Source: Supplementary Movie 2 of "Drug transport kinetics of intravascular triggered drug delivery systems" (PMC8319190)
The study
The authors build a computer model of drug carriers triggered to release their load inside blood vessels, and compare it with confocal imaging of Lewis lung carcinoma tumours in dorsal skinfold window chambers of living, anaesthetised C57BL/6 mice.

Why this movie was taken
It is one of the recordings used to test the model. Temperature-sensitive liposomes carrying the green dye carboxyfluorescein (a drug stand-in with negligible cell uptake) were injected intravenously. Dye inside liposomes is quenched; free dye is about 30 times brighter. The tumour was imaged before, during and after local heating to about 41-42 °C. The supplement names the fast-release formulation (fTSL); a figure legend lists the slow and fast movies in the opposite order, so this is slightly unsure. Single green channel, one panel, one image every 10 s, 20 min in total (120 frames). No clock or scale bar is visible in the frames supplied. The raw recordings could include tissue motion.

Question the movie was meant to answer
How does dye fluorescence inside and outside the tumour vessels vary over the recording?

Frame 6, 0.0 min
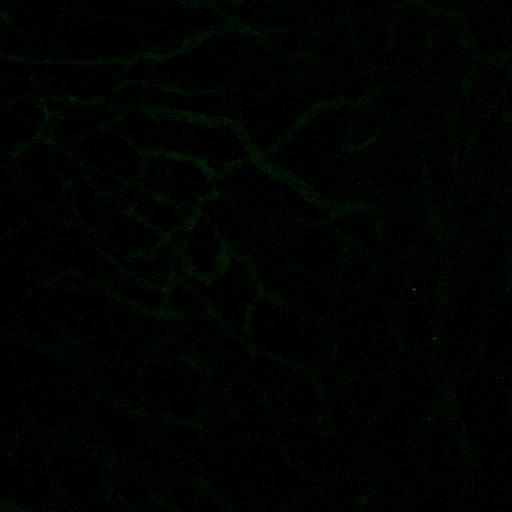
This is the living blood supply of a Lewis lung carcinoma, carrying liposomes loaded with carboxyfluorescein at self-quenching concentration. Narrow, winding vessels join in irregular loops around avascular islands, as is typical of tumour angiogenesis, while a longer, straighter vessel runs along one flank and may be a larger feeding or draining vessel; flow direction cannot be read from one still.

Liposomes, roughly 100 nm across in most such formulations, cross even leaky tumour walls slowly. Near 41-42 °C their lipid bilayer passes through its melting transition and becomes permeable, so dye escapes into plasma and is diluted out of quenching. Small free dye can then cross the endothelium down its gradient, or be carried off in the blood and cleared by the kidneys. Heating therefore tests a race between release, transit through the heated segment, extravasation and washout back into blood.

At present the carriers appear largely intact. The vessels are barely visible as recorded and need 14-fold brightening, yet the signal follows their lumens, so liposomes are already circulating through the network. This faint glow probably combines incompletely quenched dye with slight leakage. The tissue between vessels stays near noise level, giving no evidence of extravasated dye: a pre-release baseline.

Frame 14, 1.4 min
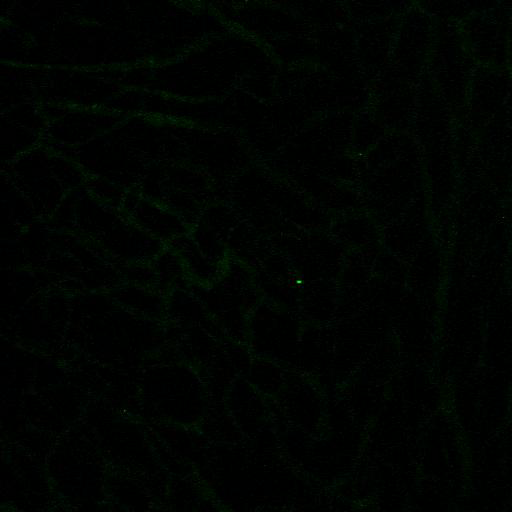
The carriers still appear to be holding their dye: the vessels need about the same brightening as before, and no dye accumulates in the tissue between them. Release would raise lumen fluorescence across the perfused network, which has not happened.

What changed is probably which depth of the tumour is being sampled. Over about a minute the branched diagonal vessel fades, its side limb first and then the trunk, along with the upper loop beside it. Meanwhile, other capillary loops emerge toward the flank and in the lower tumour. Slow tissue movement through the thin optical section explains this exchange best. Intermittent perfusion is common in tumours, but stalled plasma would retain its dye, so fading by that route would require collapse or dye-free replacement.

The emerging vessels correct my earlier reading: some islands that I called avascular were empty only in that plane. Single-vessel intensities here therefore cannot be read as dye kinetics.

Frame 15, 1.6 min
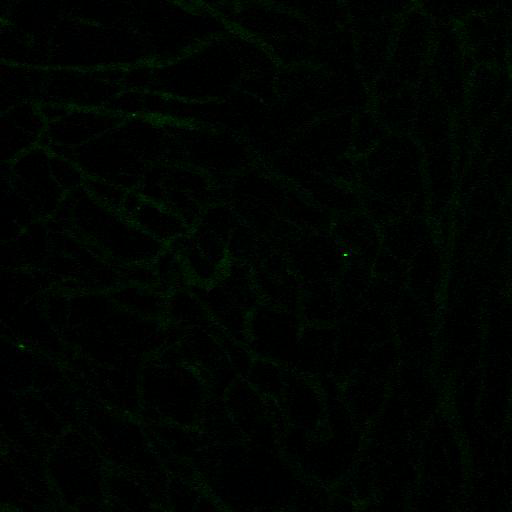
The liposomes are probably starting to release carboxyfluorescein. After more than a minute of almost constant signal, the whole field brightens by about a fifth in these ten seconds, and lumens gain roughly a tenth to a quarter in the winding capillaries, the lower bed, the far flank and the upper vessels alike. Tissue shifting through the optical section would trade some vessels for others, so it does not explain a gain in every region, although the step is small enough to need confirmation. The tissue between vessels stays almost dark, so extravasation cannot be judged yet.

Depth is still drifting a little: the upper loop and parts of the diagonal trunk are slightly clearer again, while the side limb leaving the U-shaped vessel is fainter.

A few isolated bright spots are also changing: the most intense one is in a different place, and a second has appeared near the opposite flank. They may be liposome clumps leaking dye, or blood cells carrying liposomes, but detector noise is possible. Blood can cross the field between images, so these need not be one object moving, and they are too sparse to account for the network-wide gain.

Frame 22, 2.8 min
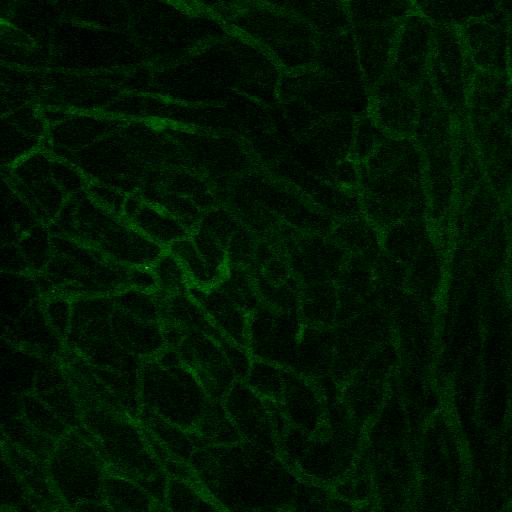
The liposomes are releasing carboxyfluorescein, as expected if the tumour is warming through their melting transition. Lumens climb without a pause over this interval: the winding capillaries are about half as bright again by 1.9 min and nearly four times brighter by 2.8 min, and the lower bed and far flank rise alongside. Tissue shifting through the optical section would trade some vessels for others. It still contributes, since the upper vessel near the edge gains little above its surroundings while the winding capillaries stand out far more, but it cannot explain a network-wide rise.

Plasma crosses a small mouse tumour segment in about 4 s (PMC9856714), so a climb lasting over a minute suggests that each pass frees more dye as temperature rises, with freed dye also recirculating. Newly arriving intact liposomes could contribute too; no temperature reading here separates these.

A faint haze now fills the tissue between vessels, appearing a little after the lumens begin to brighten. It may be the first free dye crossing the endothelium, but out-of-focus vessels would add similar light. Lumens remain clearly brighter than tissue, so the gradient favours outward diffusion.

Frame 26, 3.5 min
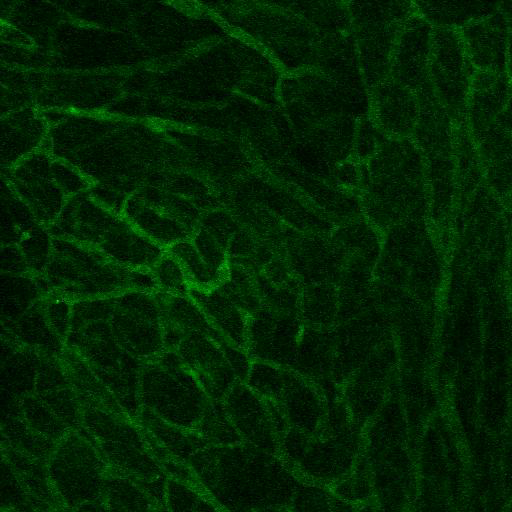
Release of carboxyfluorescein is continuing and has not levelled off. Lumens brighten from image to image in the winding capillaries, the U-shaped vessel and, more modestly, the long flank vessels, gaining roughly half to three quarters over 40 s. Washout by fresh blood has therefore not yet overtaken release plus returning free dye, probably because the tissue is still warming or dye is building up in the circulating plasma.

The tissue islands between vessels about double over the same time, so they gain proportionately more than the lumens. Out-of-focus lumens alone should brighten the islands only in step, so early extravasation is now the likelier reading, although a black-level cutoff in these dim islands could exaggerate their gain. The haze is diffuse, without bright cuffs around particular vessels, as expected if a small solute crosses many vessel walls and spreads quickly. Vessels remain well above tissue, keeping the gradient outward.

The thin vessel above the long straight one fades while neighbours sharpen, so depth is still drifting and single-vessel curves remain unreliable.

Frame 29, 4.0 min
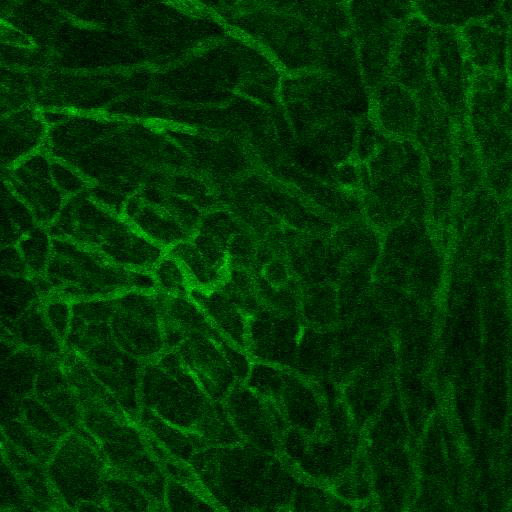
The heated plasma keeps gaining free carboxyfluorescein, so liposome release plus returning dye still exceeds loss to tissue and washout. The U-shaped vessel and the capillaries around it brighten by more than a third over these 30 s without a plateau. A short side branch on the vessel feeding into the U blurs midway and is sharp again at 4.0 min, so tissue there seems to have moved away and come back, possibly with breathing. The first and last images therefore sample nearly the same depth locally, making this rise more trustworthy than earlier single-vessel changes.

The far-flank vessels are dimmer throughout, but they gain by about the same proportion. Release and mixing are therefore reaching both regions together, and the lower absolute brightness there more likely reflects deeper or partly out-of-focus vessels than a weaker response.

The islands between the brightening capillaries lighten by nearly half, slightly faster than the lumens, but remain well below them. This is compatible with dye leaking outward, though out-of-focus vessels add some of the haze.

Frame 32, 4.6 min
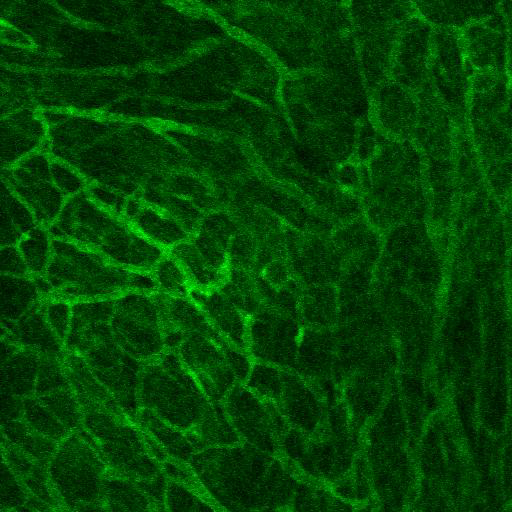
The tumour plasma is still gaining free carboxyfluorescein: release plus returning dye outpaces loss, with no plateau yet. Over these 30 s the U-shaped vessel, its feeding trunk and the surrounding capillaries brighten by about a third, the fine loops in the lower tumour by a little less, and the long flank vessels by about a quarter. The whole perfused network is therefore still responding together, with the flank only slightly behind.

The islands lighten by roughly a third both among the winding capillaries and in the darker gaps between the long flank vessels, at least keeping pace with their lumens. Dye leaking across many vessel walls at once would do this. Out-of-focus light from the same vessels would also rise in step with them, so the relative rise in these 30 s does not by itself separate the two. Lumens remain brighter than tissue, so the gradient still points outward.

The wide vessel continuing beyond the long straight one becomes more distinct, and small loops beside the U's feeding trunk sharpen, so some local gains probably reflect depth shifts rather than dye.

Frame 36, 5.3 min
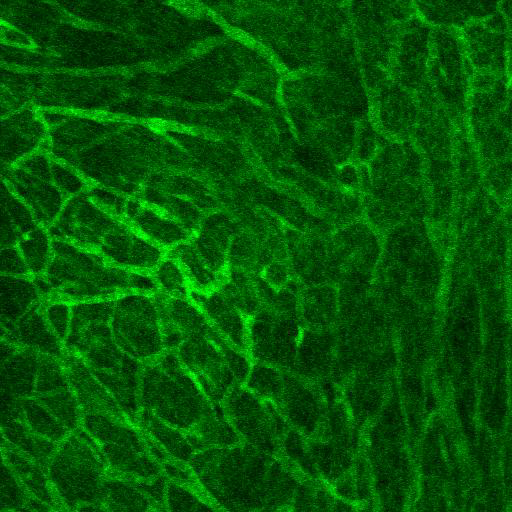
The tumour plasma still holds a rising load of free carboxyfluorescein, gaining close to a quarter over these 40 s, only a little more slowly than before. Release plus returning dye still outweighs loss, and the margin is at most beginning to narrow. The capillaries around the U-shaped vessel, the branch point on the long straight vessel, the lower bed and the long flank vessels all brighten by a similar proportion with no abrupt step, as expected if they share the same dye-loaded plasma.

The islands within the capillary beds lighten slightly faster than their vessels, and lumens stay clearly brighter than tissue, so dye would still diffuse outward. The near-parallel rise suits tissue that fills within tens of seconds, but out-of-focus lumens add to it; tissue staying bright while lumens fall would be stronger evidence.

The wide vessel beyond the long straight one blurs again, so its earlier sharpening probably reflected depth, and part of a rounded loop near the flank fades, probably for the same reason.

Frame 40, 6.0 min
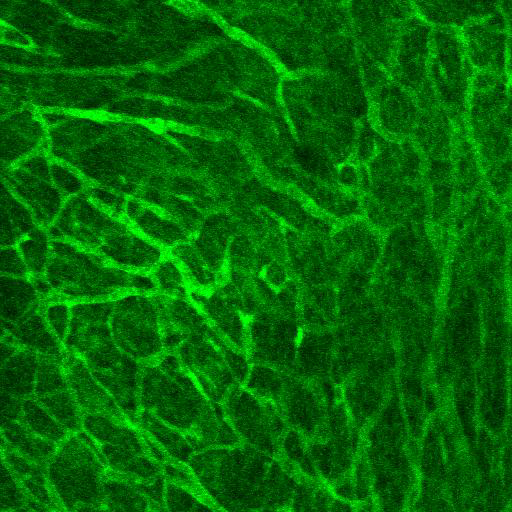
Free carboxyfluorescein is still accumulating in the tumour plasma, and the regions are now diverging. The winding capillaries, including the U-shaped vessel, gain only about a tenth over these 40 s, while the far-flank vessels gain about a fifth. Because even unclipped winding capillaries slow, display limits are not the whole reason; plasma there may be approaching a balance between release, return and loss before the flank does, although a small depth shift could contribute.

The tissue around the winding vessels is catching up: islands there and in the lower bed lighten by about a sixth to a fifth, more than the neighbouring lumens. Dye leaking out while plasma slows its rise would do this, and out-of-focus light from those same lumens should not outpace them. Lumens remain brighter than tissue, so there is no sign that the gradient has reversed.

The wide vessel beyond the long straight one sharpens again, mostly in the last 10–20 s, as does the thin vessel above it, while a few capillary segments on the opposite side of the bed soften. This vessel's repeated clearing and blurring points to tissue moving back and forth through the optical section, rather than perfusion stopping and restarting.

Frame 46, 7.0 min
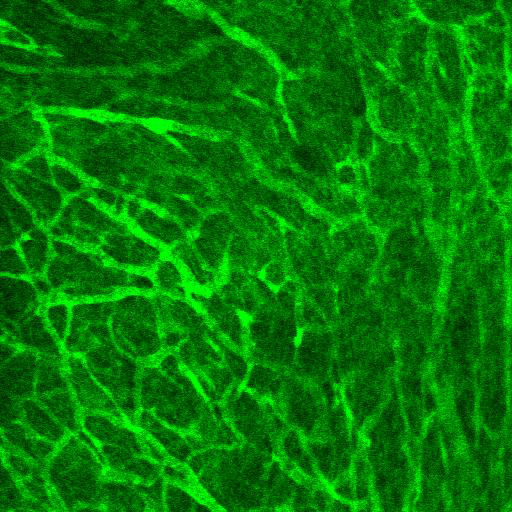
The plasma is still gaining free carboxyfluorescein, though more slowly than at first. Over this minute the winding capillaries, including the U-shaped vessel and its feeding trunk, gain a little over a tenth, the lower bed about a sixth and the far-flank vessels about a fifth. Release and returning dye therefore remain ahead of loss everywhere, and the flank is still catching up. Recirculating dye, later warming there, or interstitium that fills at a different pace could each produce that difference.

The tissue islands rise by about a sixth in the winding bed and about a quarter in the lower far flank, at least matching their lumens, as a filling interstitium would. But the thin vessel above the straight one fades and the wide vessel beyond it blurs again, while short rung-like links between two neighbouring capillaries sharpen. The sampled depth has therefore shifted here, and defocused vessels could supply some of that haze. Lumens still stand above tissue, so net diffusion should remain outward, with no sign that washout is clearing the plasma.

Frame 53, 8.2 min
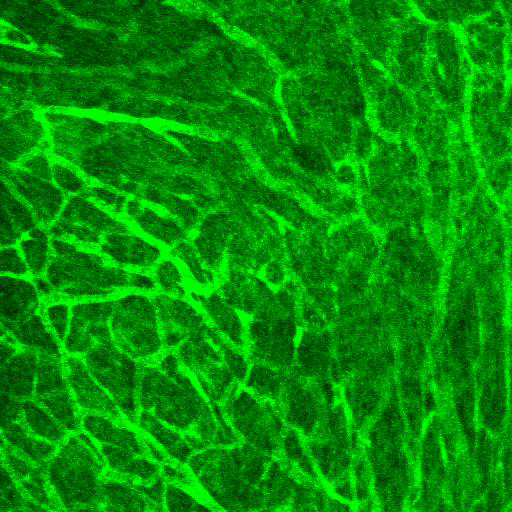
The plasma is still gaining free carboxyfluorescein. Release plus returning dye remains ahead of loss: vessels across the network brighten by about a tenth to a sixth over this 1.2 min, at roughly half the rate seen near 4 min, and the U-shaped vessel becomes almost uniformly bright. Its apparent thickening probably reflects signal reaching the display limit, not dilation. Vessels on the far flank gain slightly more than the winding bed, supporting slow catch-up there. In a heated tumour plasma dye approaches a plateau as released dye fills the interstitium (PMC9856714), and this slowing fits that approach.

Tissue lightens too, by about a sixth in the winding and lower beds, and more beside the branch point of the long straight vessel, where a diffuse patch without a bright cuff gains over a quarter and pulls ahead of other islands. Dye leaking more freely or draining more slowly there fits, but saturated lumens also scatter more haze, and lumen-to-tissue ratios are unreliable where signal clips. Unclipped capillaries still exceed their islands, so net flux should remain outward.

The upper curved vessel's wide stretch gains less than its surroundings while its lower limb stays clear, again suggesting a depth shift rather than lost perfusion.

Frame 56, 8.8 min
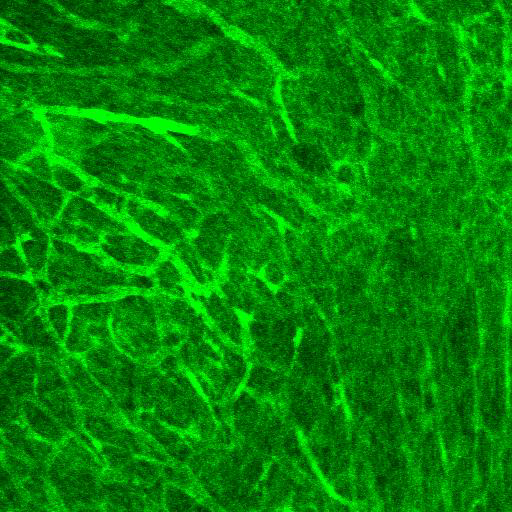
The tumour's dye load reaches its plateau, and then the tissue shifts relative to the optical section. Whole-field signal still creeps up by about 1% to 8.6 min, its slowest gain since release began, so release plus return roughly equals loss. By 8.8 min the long flank vessels and the lower capillary bed fade sharply, including the broad diagonal trunk in the lower tumour. Washout alone would dim connected lumens more evenly, yet the upper curved vessel holds its signal, and a thin, previously indistinct capillary below the small ring-shaped loop becomes clearer. Heat-induced vascular collapse is possible, but less likely to coincide with that emergence. The U-shaped vessel narrows and loses its uniform brightness, as a section nearing its edge would show. A first loss of dye could be hidden beneath this movement.

The islands change little in the winding and upper regions and drop only slightly in the lower bed and flank. Tissue holding its signal while lumens fade fits extravasated dye persisting in the interstitium, but defocused vessels just outside the plane would do it too. The lower lumen-to-tissue contrast is therefore no evidence that the gradient is reversing.

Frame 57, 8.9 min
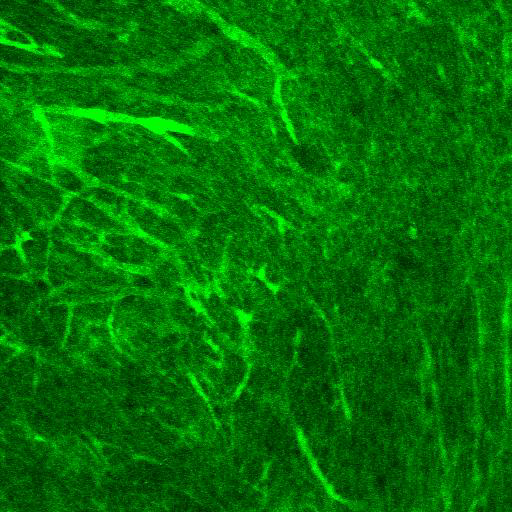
Free carboxyfluorescein is probably starting to leave the tumour while the tissue is still slipping through the optical section. Within 10 s most of the lower winding capillary bed fades, along with the diagonal trunk above it, the small ring-shaped loop and the upper parts of the far-flank vessels. That selective loss, and a short arched capillary in the lower bed that gains a clear connection to the vessel above it, point to a changed depth. But whole-field signal falls by about 15%, and vessels that keep their shape in the lower tumour and mid-field also lose nearly a tenth, which a shift alone would not readily produce. The upper curved vessel stays bright, but its lower limb is close to the display limit, so a fall there could be hidden.

The tissue islands fall too, by about a fifth in the lower bed and the far flank and about a tenth among the winding capillaries, whereas those near the upper vessels and the diffuse patch beside the straight vessel's branch point hold. Loss of leaked dye and less out-of-focus vessel light would both darken islands; tissue that holds while nearby lumens fall is what retained extravasated dye would show.

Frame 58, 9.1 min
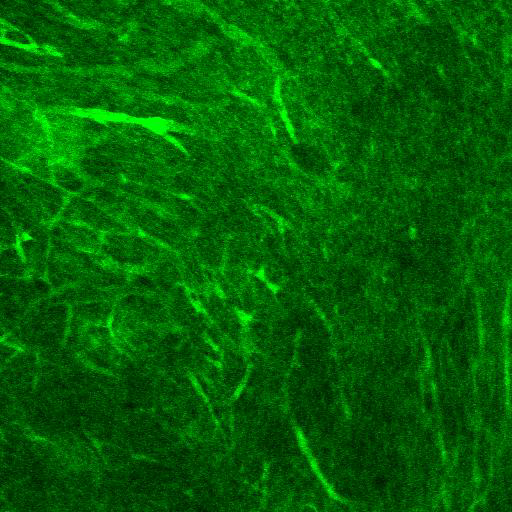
The tumour is losing free carboxyfluorescein, and movement through the optical section exaggerates the loss in places. Over these 10 s the whole field dims by about 14%, including islands in nearly every region and vessels that keep their place and shape, so washout and dilution now exceed release plus returning dye. Depth change continues as well: the parallel capillaries below the long straight vessel fade or break into segments, and that vessel loses signal toward its branch point and far tip while its middle stays near the display limit. The upper curved vessel's wide stretch also fades, yet the Y-shaped capillary junction and several short segments remain clear, and a fine curved capillary emerges in the lower bed. Vascular shutdown would not readily explain that mixture.

The diffuse patch beside the branch point behaves differently. Its haze barely changes while the vessels crossing it and neighbouring islands dim visibly. Light scattered from those lumens should have fallen with them, so this lag favours dye that has leaked into the interstitium there, although a wide defocused vessel remains possible.

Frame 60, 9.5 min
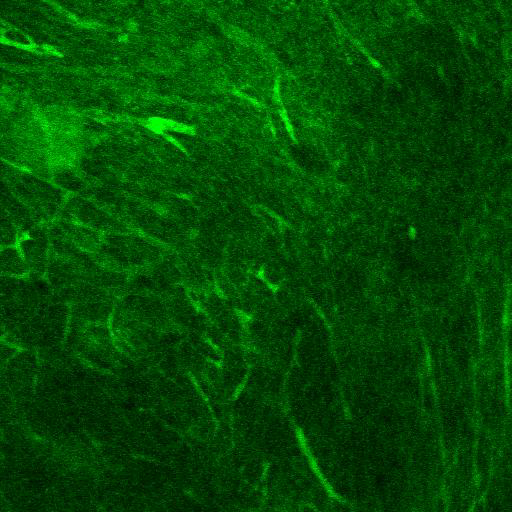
Free carboxyfluorescein is draining from the tumour while the tissue still slides through the optical section. The field loses nearly a quarter of its signal in 20 s, and tissue background, flank vessels and lower-bed vessels fall together, so dye loss from plasma and interstitium is now the main change. Selective changes on top of it mark the movement: the long straight vessel changes little until 9.3 min, but by 9.5 min its middle has largely faded, while its forked tip stays near the display limit and one limb of the fork fills out. Connected lumen should not clear so selectively by washout. The small branched vessel near the edge also gains side links.

The loss is uneven. Islands in the lower bed, winding bed and far flank lose about a quarter or more, those around the upper vessels less than a tenth, and the diffuse patch about an eighth. Slower perfusion or a larger pool of leaked dye in those two areas could explain the lag.

The patch persists as the vessel within it blurs and the adjoining lumen fades, and its fairly distinct border favours dye pooled in the interstitium over haze alone, although a wide, defocused vessel is still possible.

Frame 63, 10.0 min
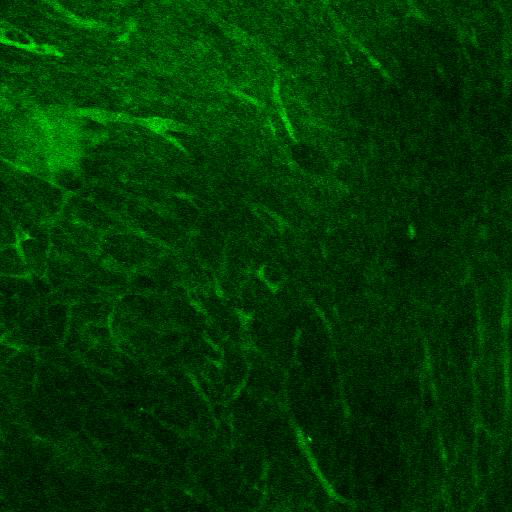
Free carboxyfluorescein keeps falling in the tumour plasma, so washout and dilution exceed release plus returning dye. Most vessels keep their positions and shapes over these 30 s yet dim together by about a quarter, including the capillary loops, the Y-shaped junction and the flank vessels, and the islands around them lose slightly more. Such a shared decline fits dye loss. The forked tip of the long straight vessel drops abruptly from the display limit by 9.6 min, then changes more slowly. Its adjoining middle stretch reappears, so some depth shift continues. Cooling after heating, or exhaustion of the liposomes' load, could explain the fall; temperature is not shown.

The diffuse patch beside the former branch point loses only about an eighth and is now about as bright as nearby lumens. Dye retained in the interstitium would clear slowly like this, strengthening the case for leakage, though a wide defocused vessel is still possible. There the outward gradient may be nearly gone, but return of dye to blood is not demonstrated. Elsewhere tissue dims with the vessels, as quickly exchanging small dye or out-of-focus light would do.

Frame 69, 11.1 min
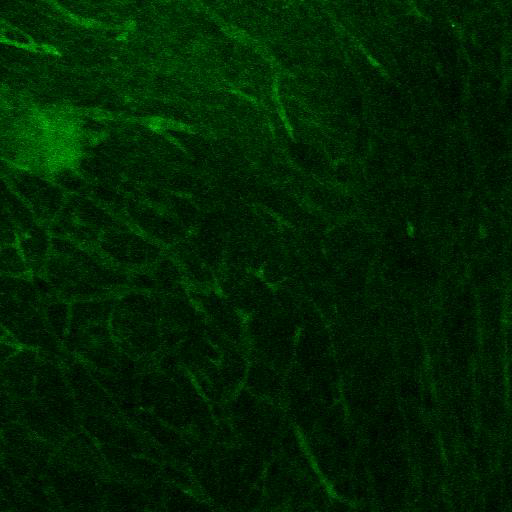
Free carboxyfluorescein keeps draining from the tumour plasma, losing about a third of the remaining field signal over this 1.1 min without an abrupt step, so washout and dilution still exceed any remaining release. The forked vessel, the short vessels near it and the long flank vessels dim together while largely keeping their shapes. In the study's recording of injected free dye, in another mouse, lumens took about 4 min to halve; here the loss is clearly faster, so dye is probably diluting from the tumour into the rest of the blood and body more than being cleared by the kidneys.

The diffuse patch dims by only about a fifth, half the fractional loss of most other islands, and now outshines the adjoining lumen. If it is dye pooled in the interstitium, the local gradient has probably reversed and favours return to blood, although a wide, slowly perfused vessel could also retain dye.

Elsewhere the islands darken as well, as less leaked dye or less out-of-focus light would produce, and most lumens still exceed them. Several broad capillaries emerge in the lower bed, and the upper curved vessel's wide stretch becomes more distinct despite the general dimming, so depth is still drifting and single vessels give only a rough rate of loss.

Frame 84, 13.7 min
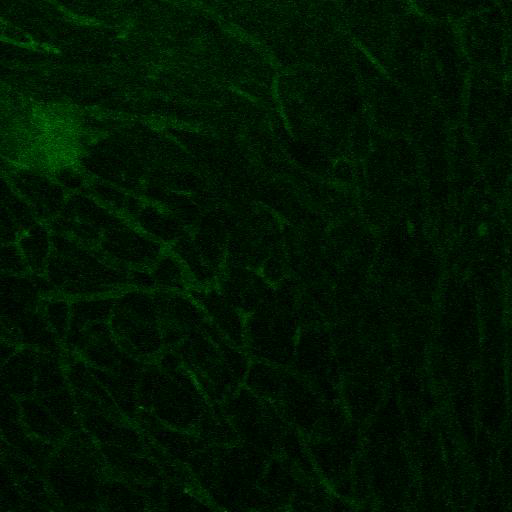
The tumour plasma keeps losing free carboxyfluorescein, but ever more slowly, so washout, whole-body dilution and probably renal clearance still exceed any remaining release. The forked vessel fades steadily almost into its surroundings, and the upper curved vessel and the vessels near the edge dim too. In the lower bed, the diagonal capillaries and the transverse vessel they join become more continuous despite this loss, so depth is still drifting.

Most tissue islands darken along with the lumens, and those in the lower bed are now clearly darker than the capillaries around them. They have not returned to their dark pre-release state, however, and they are brighter than the same tissue was on the way up, when lumens were equally bright. That lag is what leaked dye returning gradually to blood would leave; out-of-focus light alone should follow the lumens both ways, unless the changed depth adds more of it.

The diffuse patch, still the brightest region, dims gradually too, losing about two fifths over 2.6 min. It keeps its extent, but its border grows softer. Freely diffusing small dye would blur an edge this way while it returns to nearby vessels, so an interstitial pool fits; a slowly flushed wide vessel or a confined compartment is still possible.

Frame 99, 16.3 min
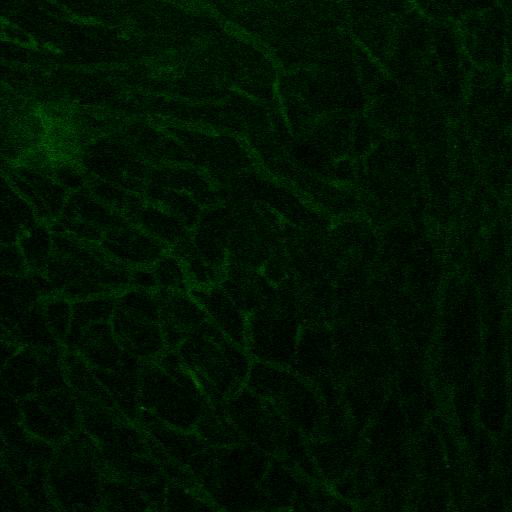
The tumour vessels are still perfused, and the tissue is probably drifting back toward a depth sampled earlier. From about 14.9 min the long straight vessel and its wide, winding continuation re-emerge, becoming nearly continuous by 15.4 min, while the diagonal capillary below the diffuse patch fades. Small loops around that capillary also return. Their dye-filled lumens argue against permanent heat-induced collapse as the cause of the losses at 8.8-9.5 min.

Free carboxyfluorescein is still declining overall, now slowly, as washout and clearance would produce. Lumens remain more visible than at baseline, so some released dye probably still circulates. The islands are darker than their bordering capillaries but are also well above their pre-release darkness, so the tissue probably keeps a low residue of leaked dye in near balance with the plasma.

The diffuse patch loses another third and shrinks slightly, revealing a streak with a side limb inside it. These look like vessels crossing a fading pool of leaked dye, which would return to blood gradually in this way; a slowly flushed junction of vessels remains possible.

